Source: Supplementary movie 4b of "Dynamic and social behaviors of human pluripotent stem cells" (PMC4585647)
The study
The authors film living human pluripotent stem cells by time-lapse and measure the behaviour of individual cells, asking whether it can help predict cell state and fate.

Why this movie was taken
It is the version of movie 4a with tracking by the authors' semi-automated software, Cell Moment Tracker (CMT). Human embryonic stem cells (H9 or H1; the line is not stated for this movie) were dissociated to single cells and plated at low density (1,500 cells/cm2). The general methods give matrigel-coated plates, mTeSR1 medium changed every 24 h, and an image every 10 min for up to 96 h in an incubator microscope. One greyscale field; colours are software overlay, not markers. Black outlines, coloured ellipses, numbers and dotted trails appear to be the tracker's outlines, cell labels and paths. The white arrows marked Type1, Type2 and Type3 point out the authors' behavioural classes in frame 1 and stay at the same image positions in the last frame. A frame number is printed (1 to 410), but no clock or scale bar.

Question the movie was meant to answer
What do individual sparsely plated cells do over time, and how do the cells labelled as different types compare?

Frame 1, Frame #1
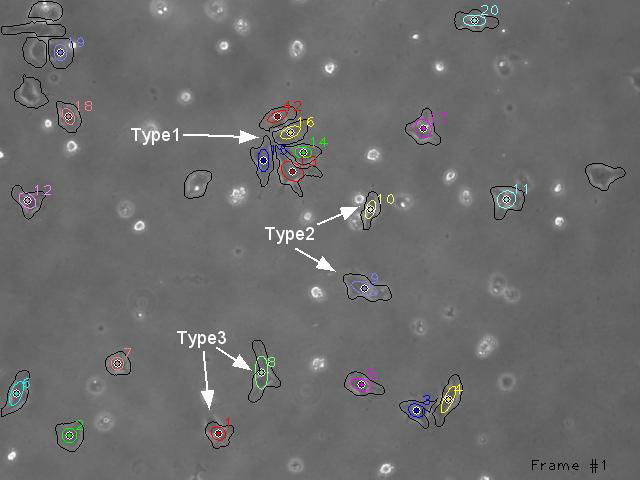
Human embryonic stem cells are epithelial cells that normally live in tight colonies, joined by E-cadherin and anchored through integrins to a laminin-rich matrix such as matrigel. Work elsewhere shows that dissociation removes those cadherin contacts and over-activates Rho/ROCK-driven actomyosin contraction, so many single cells bleb and die. Survivors must grip the matrix, crawl, find neighbours and divide to rebuild a colony. By following individuals, the experiment asks which manage this and whether early behaviour separates the labelled types.

At the start, a minority of cells has attached and spread. These are thin, low-contrast and angular or spindle-shaped, with tapered protrusions (cells 8, 13 and 4), as expected when actin pushes the edge out against new integrin adhesions. Scattered among them are small, rounded, bright or granular bodies, probably cells that failed to attach or are dying, though a single frame cannot prove it.

Contact already varies. The Type1 arrow points to a group of five closely apposed cells, which could be early aggregation or sister cells, whereas the cells marked Type2 (9, 10) and Type3 (1, 8) lack spread neighbours. Both of those classes look similarly isolated and spread, so whatever distinguishes them must emerge over time.

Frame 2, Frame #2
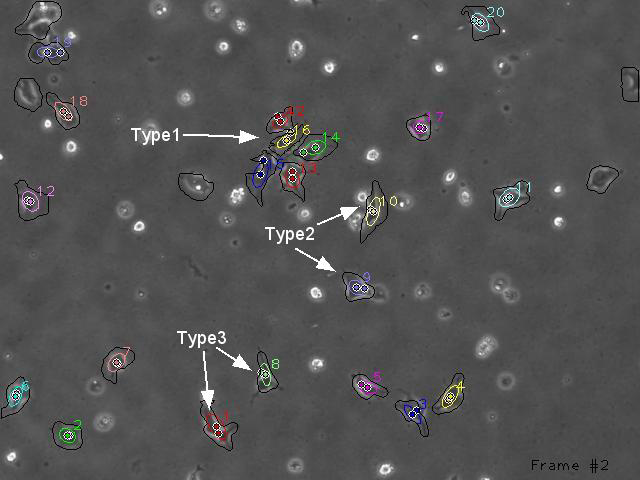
The attached stem cells are actively remodelling their grip on the matrix, and most change shape more than they change position. Cell 1 pushes out a new protrusion, while cells 8 and 17 pull theirs in; cell 10 is a long spindle in both frames, although its outline only now takes in the whole length. This probably reflects actin-driven protrusion at new integrin adhesions alternating with actomyosin contraction that releases old ones. Cell 9 also looks shorter, but a faint round body now sits where its lobe was, so the earlier outline had probably included a neighbour.

The Type1 cells stay together but rearrange: 14 and 15 shift outward while 16 moves inward. They are therefore motile within a loose group, and probably not yet locked by mature cadherin junctions. Both Type2 and Type3 cells remodel in place, so this step does not separate them. Most of the rounded bodies barely move, consistent with non-adherent or dying cells. No division is evident among the numbered cells.

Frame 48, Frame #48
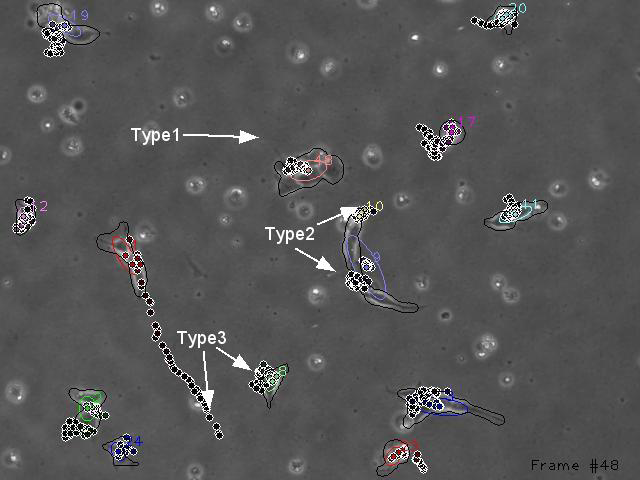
Over about 7.7 h at 10 min per frame, the surviving stem cells divide, die and begin to rebuild contacts. The untracked version of this recording shows what the outlines hide: cells round up, usually for about 20-40 min, and cleave. Type1 cells 13 and 15 are each two by frames 6 and 13, Type2 cell 9 by frame 25, cell 4 by about frame 30, cell 11 by frame 45 and Type3 cell 1 by about frame 46. Elsewhere, normal human embryonic stem cells that divide after sparse plating also do so early, at a median of about 8 h (PMC4110749).

Death runs alongside. One Type1 cell blebs into granules at frame 6 and another body turns granular near frame 41, yet the rest draw together by frame 17 and compact into one cluster (48), probably through new E-cadherin junctions. Bright or granular remains replace cells 6, 18 and 21. Cells 3 and 4, then 5, also join, and cell 7 reaches cell 2.

The labelled types diverge. Cell 1 migrated far as a long spindle before rounding, and its daughters now lie end to end; Type3 cell 8 stays local. Cell 9's daughters stretch apart, and the upper one meets cell 10 by about frame 43. Cell 17 has rounded, probably entering mitosis.

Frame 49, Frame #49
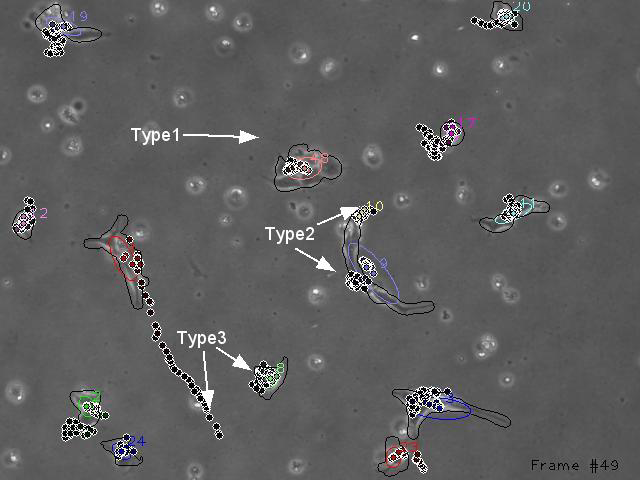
Type3 cell 1's two new daughters begin to pull apart. Over about 10 minutes the leading daughter opens two narrow, diverging arms, while the trailing daughter draws out in the opposite direction, leaving only a thin strand and some bright granular bodies between them. The tracker still outlines the pair as one cell. Each sister has probably built its own actin-driven front, so their traction now loads whatever bridge or young junction remains. The bunched track points fit the mother having stopped to round up, so her long, nearly straight run ended with mitosis rather than with a simple loss of direction. One frame cannot show which of the leading daughter's arms will win.

Type3 cell 8 retracts its pointed process but stays in place. The Type1 cluster reshapes its free edges without separating, consistent with cohesion that leaves peripheral protrusion active. The Type2 cells remain a continuous chain, in which one daughter of cell 9 overlaps cell 10 and the other lengthens its far arm slightly. Cell 17 remains round with no cleavage visible, so it is probably still in mitosis.

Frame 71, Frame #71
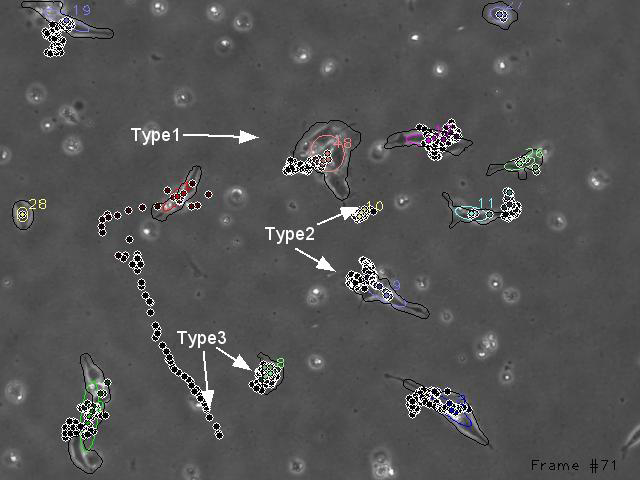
Over about 3.7 h, cell-cell contacts prove reversible: some sister cells part while other cells join. Type3 cell 1's daughters are fully apart by frame 51. The trailing one travels back and by about frame 61 joins the group of cells 2 and 7, which cell 24 also reaches. In that group cell 2 appears to round and divide at about frames 54-57, and one member turns granular near frame 67, so birth and death continue inside it. The other daughter turns sharply, migrates with several granular bodies attached, then shuttles back and forth, suggesting unstable front-rear polarity.

Cells 11 and 26, sisters from the earlier division, stretch a thin bridge between them that gives way by about frame 67. Traction at opposite ends probably overcame it. Cell 17 cleaves at frame 50, and its daughters spread but stay joined.

The Type2 cells instead gather. Cell 10 and the upper daughter of cell 9 slide together toward the lower daughter and by about frame 61 form one group, while label 10 stays behind on empty matrix. The Type1 cluster remains cohesive as it spreads and extends lobes, and Type3 cell 8 stays local.

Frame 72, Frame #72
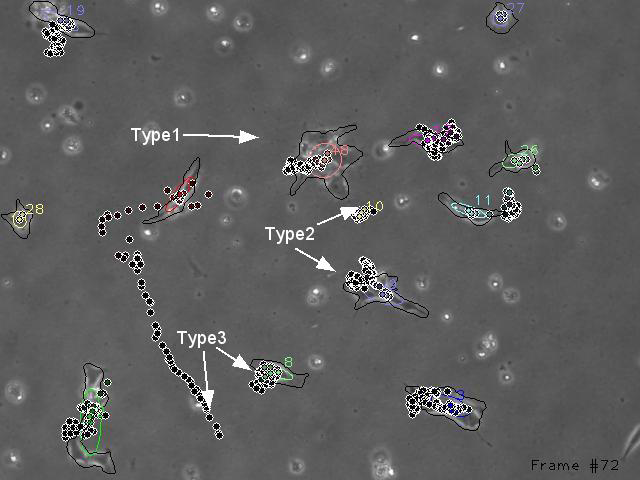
Over about 10 minutes, the stem cells mainly redistribute their protrusions, with little net travel and no visible division or new separation. The Type1 cluster extends a long thin arm and several shorter ones while its lower lobe persists, so its outline becomes more star-shaped. Its outer cells are probably extending actin-rich protrusions, perhaps probing for matrix or neighbours, while cell-cell adhesion holds the group together. Bright bodies stay wedged among the spread cells, consistent with remains of members that have died.

The tracked daughter of Type3 cell 1 stretches at both ends, so its polarity still looks bipolar rather than committed to one front. Type3 cell 8 extends a broad process away from its body, showing that a cell that stays local can still protrude strongly. The Type2 group keeps the long arm of its outermost cell and spreads at the opposite end, where granular bodies cling to it.

Cell 3's group pulls in its tapered ends, leaving a thin thread that is probably a retraction fibre still anchored to matrigel. Cells 27 and 28 become more angular, consistent with spreading. Sisters 11 and 26 remain apart while each reshapes.

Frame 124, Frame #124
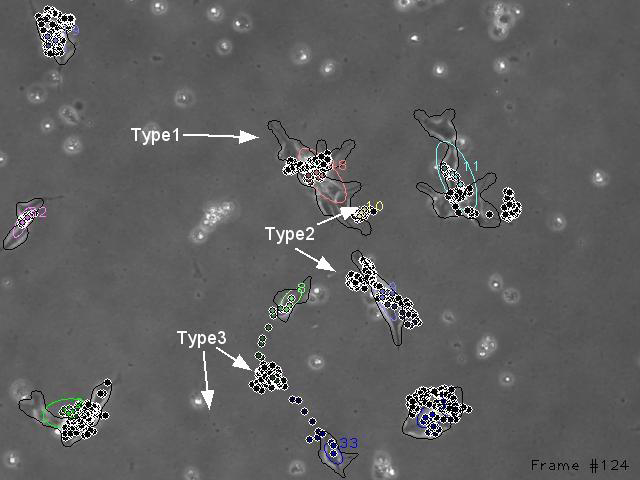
Division and death now separate the Type3 cells, while the Type1 group turns over its members without falling apart. Type3 cell 8, after staying local, rounds up at frame 107, cleaves at frame 110 and by frame 114 has two separate spindle daughters, 8 and 33. They crawl in opposite directions instead of founding a colony. The tracked daughter of Type3 cell 1 carries a growing load of granular bodies, rounds up near frame 110 and is granular fragments by frame 116. It probably died by apoptosis, so vigorous migration did not ensure survival.

In the Type1 group one cell swells into blebs around frames 78-81. The apparent contraction near frame 89 is largely an upper cell rounding for mitosis, cleaved by frame 92, and a lower cell rounds and respreads as two around frames 106-111. The group then re-extends long arms from separate cells, with bright remains held between them.

The Type2 group shortens, drifts away, rounds up near frame 108 and respreads back toward its earlier site. Sisters 11 and 26 touch again by about frame 80 and by about frame 107 are joined to cell 17's daughters, showing that separation is reversible.

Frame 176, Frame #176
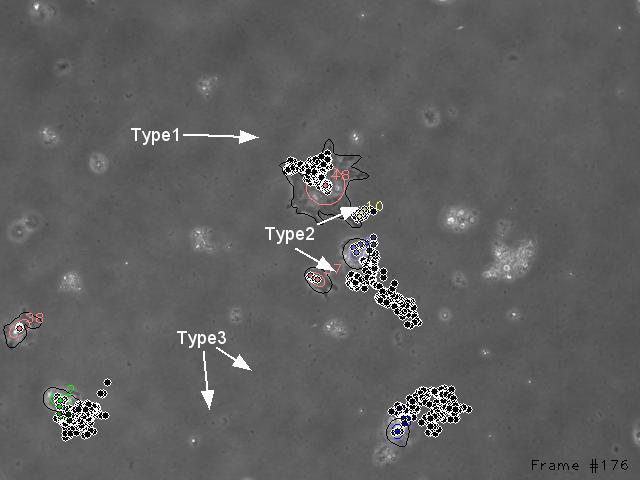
Survival narrows abruptly, and being in a group does not guarantee it. Between frames 131 and 132 loose bodies vanish across the field, surviving cells pull in their arms, and cell 11's group changes from several spread cells into a granular mass with 36 standing apart. The Type2 group and cell 3's group become blebbing, compact masses within a few frames, and by frame 141 cells 32, 35 and 36 are gone as well. Such a synchronous change points to a medium change that washed away weakly attached cells and probably stressed the rest, rather than to adhesion failing independently in each group.

The Type1 cluster responds differently. Its separate, spiky cells press into a smooth bar, which from about frame 150 opens into a broad sheet with visible cell borders and short edge spikes, as expected if cadherin junctions now share tension. The compact Type2 group keeps blebbing, yet crawls back toward that sheet without joining it. Cell 2's group also compacts but persists.

Of the two Type3 cell 8 daughters, 33 is gone by frame 132, through loss or leaving the field. The other moves toward the Type2 group and then stays as a short spindle; the new label at its site is re-tracking.

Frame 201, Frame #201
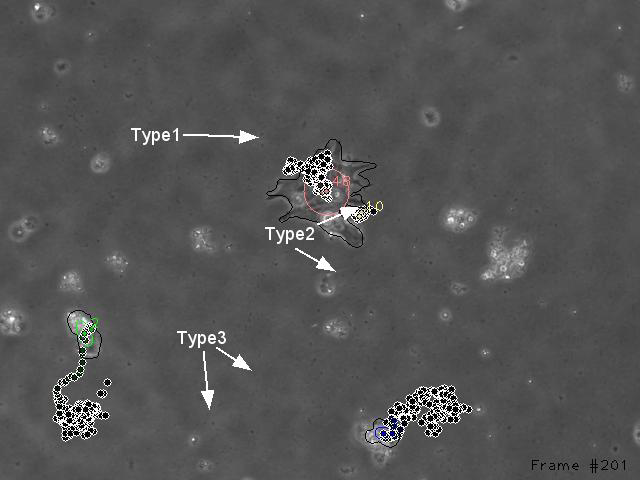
The Type1 and Type2 lineages now converge. Over about 4 h, the compact Type2 group, which contains cell 9's descendants and probably cell 10's, respreads, touches the Type1 sheet by about frame 190, and is outlined with it by frame 193. It first forms a distinct lobe in which more than one nucleus shows, then draws closer as a shorter extension. Membrane contact probably let new cadherin junctions form and actomyosin tension pull the newcomers in, though merged outlines alone cannot prove firm adhesion. Near the boundary a cell rounds up from about frame 199, but its fate is not yet clear. The sheet meanwhile keeps extending and withdrawing edge spikes without losing cohesion.

The remaining tracked daughter of Type3 cell 8 rounds into a refractile ring, then turns dim and granular by frame 200, so it probably died. Cell 38, relabelled 39, rounds too, and a granular mass then occupies its place.

Cell 2's group, local for most of its track, travels away from its old site and by frame 200 stretches into two bodies. A daughter of Type3 cell 1 had joined this group, so a Type3 lineage may still survive in it. The other compact group reshapes with little travel. No cleavage is resolved.

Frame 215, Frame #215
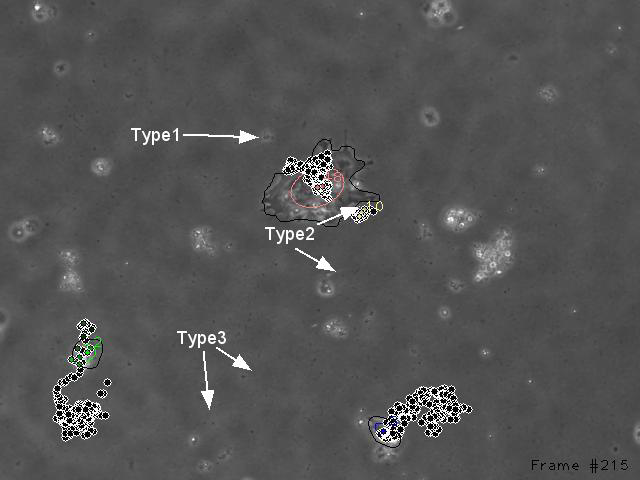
The Type1 colony now absorbs the Type2 newcomers into its sheet. Over about 2.3 h the joining lobe shortens and flattens into a shared margin by frame 210, leaving no separate body behind. This strengthens the case for real attachment, probably with cadherin junctions carrying tension between the two, although the junctions themselves are not marked. The rounded cell near the boundary flattens by frame 204 without a resolved cleavage, while several bright granules stay along that margin, so mitosis, death or both remain possible there. The colony's free edge keeps its short spikes throughout, and its covered area rises by only a few percent after frame 206, so recruitment does not set off a large spreading wave.

Cell 2's group, which had started travelling, parts into two bodies by about frame 202. By frame 210 they lie together again, back along the path, so both its late motility and its separation were reversible. The other compact group stays local.

The granular mass left by cell 11's group sheds a fragment, consistent with death. No division is resolved.

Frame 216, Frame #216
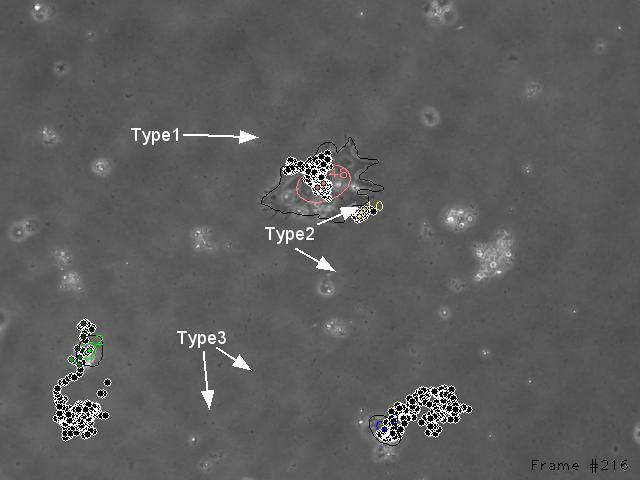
The Type1 colony, now including the Type2 newcomers, barely changes its spread area over about 10 minutes, so this step is local edge remodelling rather than contraction. Individual spikes swap around the margin: some fingers withdraw, while dark arms lengthen beside the bright granules on one side, and the edge stays scalloped between them. Such scalloping is expected when actomyosin tension draws in membrane between the integrin adhesions that hold, while actin drives new arms. The change in outline at the broad end mostly reflects how much of a thin, already spiky edge the tracker includes, so it is not evidence of retraction.

The colony's interior stays continuous, with cell borders and several nuclei visible, and the bright bodies keep their places. Cell-cell adhesion therefore probably spreads edge tension across the group. The two compact groups barely change, and the large granular masses stay put while several small loose bodies shift, consistent with weak or no attachment. No division or new separation is visible.

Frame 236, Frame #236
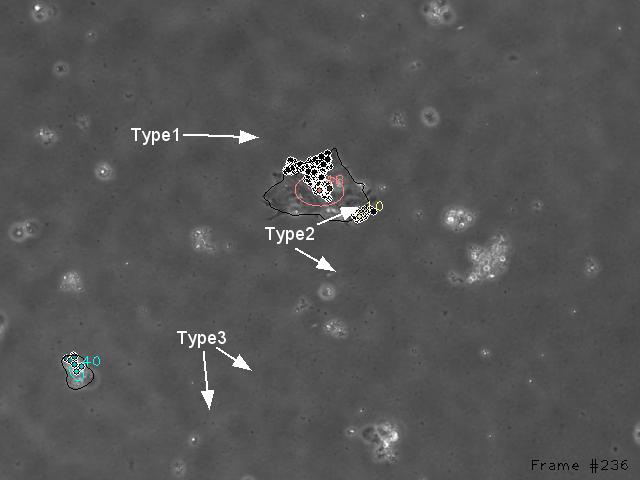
Survival narrows again: over about 3.3 h the compact group that had stayed local is lost, leaving the Type1 colony and the formerly travelling group. By frame 219 the local group is a refractile, lumpy mass that never respreads, most likely dying by apoptosis with membrane blebbing, although its death is not directly marked.

The travelling group flattens briefly, rounds up by about frame 226 and stays bright and round for roughly an hour, having moved back along its earlier path. It then stretches into two lobes. The new label 40 is probably the same group re-tracked. Rounding could reflect contraction or a mitosis, but no cleavage is resolved.

The Type1 colony, with its presumed Type2 recruit, respreads into a broad sheet by frame 223, then contracts to a smaller, smoother triangle without losing cohesion. Fine threads left beyond its retreating edge support retraction fibres, so actomyosin contraction probably outpaces protrusion here. Its spreading is cyclical rather than steady growth.

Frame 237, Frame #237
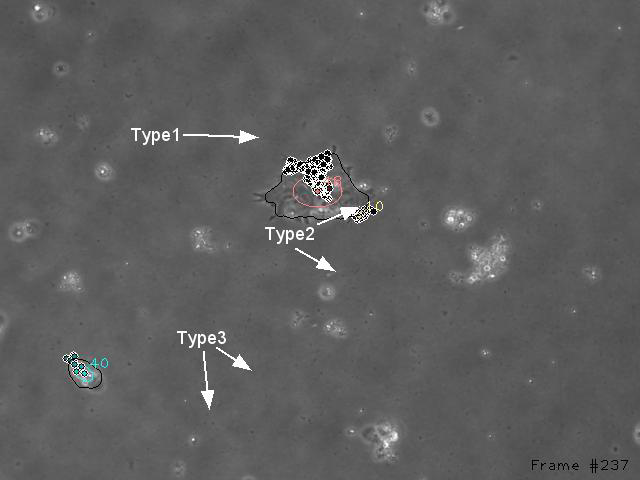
The Type1 colony stops contracting and holds its area to within a few percent over about 10 minutes, while its edge keeps exchanging arms. The corner opposite the bright granules sends out longer, thin spikes, short fingers shift along the lower margin, and the concave walls between the other corners persist. The spikes are probably new actin protrusions or membrane moving along retraction fibres still held to matrigel, and the concave walls fit tension between fixed integrin adhesions. The narrower outline partly leaves out these thin processes, so it overstates how much the margin has let go. Cell borders remain visible in the interior, so the group stays joined as its rim remodels.

Group 40 loses its two-lobed outline and is drawn as a single oval, slightly further on. This could be a short crawling step, in which the front holds while the rear contracts, but a dim rounded body lay beside the group just before, so the outline may simply include less of it. No cleavage is visible, and the change gives no support for division.

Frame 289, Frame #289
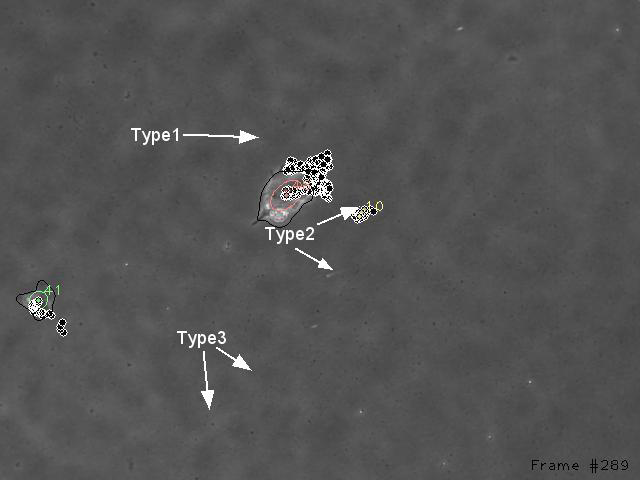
Only two adherent groups remain in the field: the Type1 colony with its Type2 recruits, and the travelling group. The granular masses and rounded bodies disappear together between frames 267 and 268, while both attached groups stay put. Gradual death would not clear everything at once, so a medium change probably washed away weakly attached or dead cells. The earlier clearance was 136 frames before, about 22.7 h, fitting the daily schedule.

Inside the colony single cells change fate. One rounds into a smooth bright sphere at frames 243-246 and has flattened by frame 247, which resembles mitosis although cleavage is not resolved. From about frame 279 bright blebs gather at its lower end into a large grape-like body, more like cell death. The colony meanwhile shifts away from the side where the recruits joined, and after about frame 272 its area falls by nearly half as it thickens into a smooth oval, as expected if actomyosin tension pulls the cells inward.

Group 40, re-tracked as 41, reverses direction until about frame 263. At the clearance it loses its clump of rounded bodies, leaving one small angular spread body, perhaps a single cell. Neither group shows sustained expansion, so survival here is not yet colony growth.

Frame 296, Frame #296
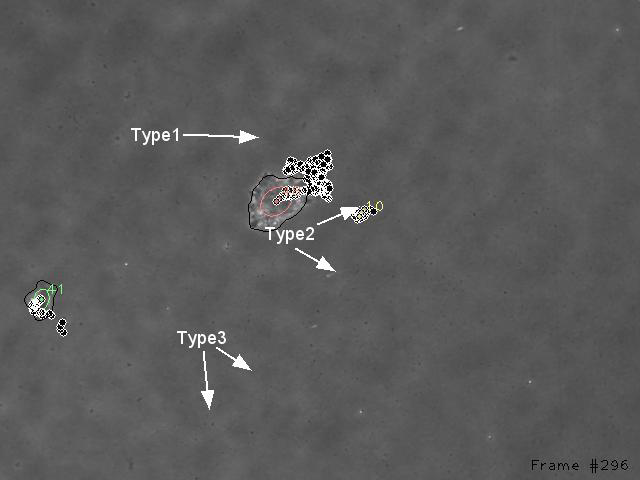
The Type1 colony begins to relax from its contraction, but over about 70 minutes it gains only a little area. It first probes the matrix with thin arms from different parts of its margin in frames 290, 291 and 293, each brief. The lower end then broadens away from the side where the recruits joined, and short ruffles replace the smooth edge, while the group stays in one piece. Probably most actin-driven protrusions fail to anchor, until adhesions along a wider front hold and let the tense cells flatten.

The large bright body at the lower end does not respread as two cells. Its grape-like blebs dim at frames 290-292 into a pale, swollen bubble with granules inside. That favours a dying member that swells and loses its contents, with its remains kept on the colony, although no death marker is present.

Group 41, now one small spread body with a bright granule attached, withdraws its pointed arm on the side away from the colony and becomes more compact. Its angular shape was therefore not a lasting anchorage.

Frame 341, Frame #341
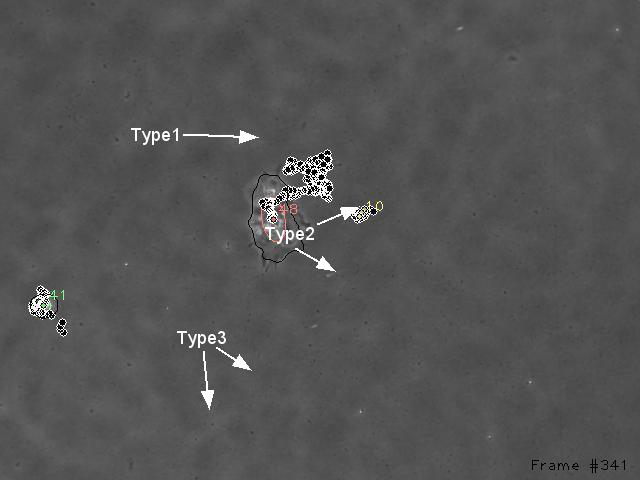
The Type1 colony turns its brief respreading into a longer spread phase over about 7.5 h, while some of its own cells apparently die. Its margin pushes out pointed corners on several sides by frame 311, and the sheet fills in between them by frame 319, as expected if actin-driven arms anchor through integrins and pull the neighbouring edge forward. Its area rises by roughly half, then changes little as it elongates: the lower end advances while the wall facing the recruits' former position draws in.

Cells within it round into bright bodies near frames 303, 307 and 317. The last two dim within about half an hour into pale, swollen, granular spheres, and faint round shells persist at the colony's edge. This fits death followed by swelling rather than mitosis, because no daughters appear and bright remains accumulate instead of being shed. Added area therefore reflects flattening more than growth.

Group 41 respreads into a small angular body by about frame 300, edges one way, then rounds up by about frame 332 and ends compact and bright. It stays local and separate from the colony.

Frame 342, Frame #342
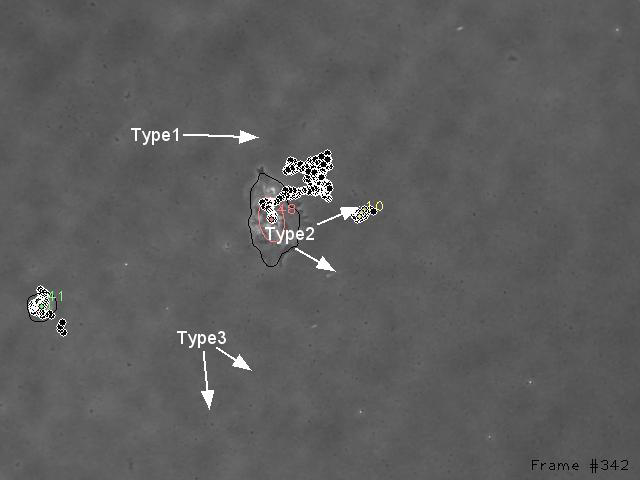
The Type1 colony, with its Type2 recruits, remodels its rim within about 10 minutes without losing cohesion or moving its centre. Its upper end narrows and replaces a thin spike with a blunt, dark tuft, probably a small actin-rich protrusion. On the recruits' former side, the concave line drawn by the tracker misses a thin, ruffled fringe that still reaches out to several points. That fringe fans slightly wider along its upper part, so this wall is protruding as well as being held under tension between integrin adhesions; the faint threads outside the line are its edge, not only retraction fibres. The opposite end draws into a lobe that reaches slightly further. Area changes by only a few percent, so this is edge remodelling rather than migration or contraction.

The bright bodies inside keep their positions, with no cleavage or shedding, as expected if they are remains of dead members held in place by living neighbours. Group 41 stays compact and shifts only marginally away from the colony, giving no sign of renewed spreading or approach.

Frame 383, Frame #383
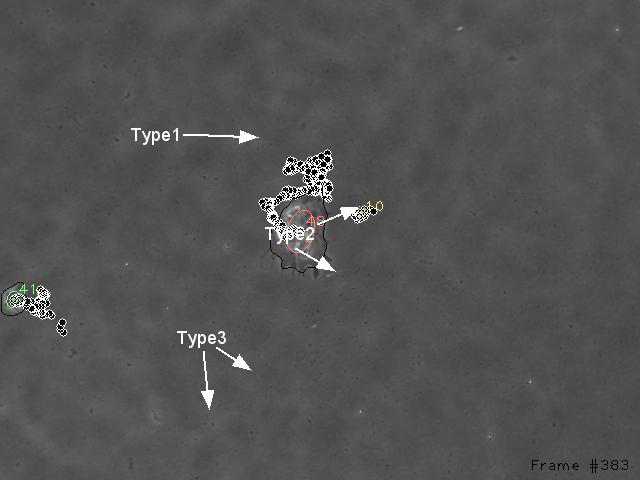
The Type1 colony, with its Type2 recruits, turns elongation into another spreading and contraction cycle, and moves as a unit over nearly 7 h. Its upper point first lengthens, then withdraws as the base broadens by frame 356. By frame 369 it is a wide sheet with many short corners, probably because actin protrusions anchor around most of its margin. The wall away from the recruits' former side then pulls in while an arm reaches out on that side, and the group becomes somewhat smaller there. This partly reverses its earlier drift, so direction is still not fixed. Fingers and threads fringe its lower margin.

About nine bright granular bodies remain distinct within the sheet and move with it, compared with about five at frame 216. No cleavage or shedding is visible, so they are probably the retained remains of dead cells, carried by spread survivors whose nuclei show between them.

Group 41 no longer stays local. It drifts away from the colony while still compact and rounded until about frame 372, then spreads again into an angular body near the field edge by about frame 380, making a merger less likely.

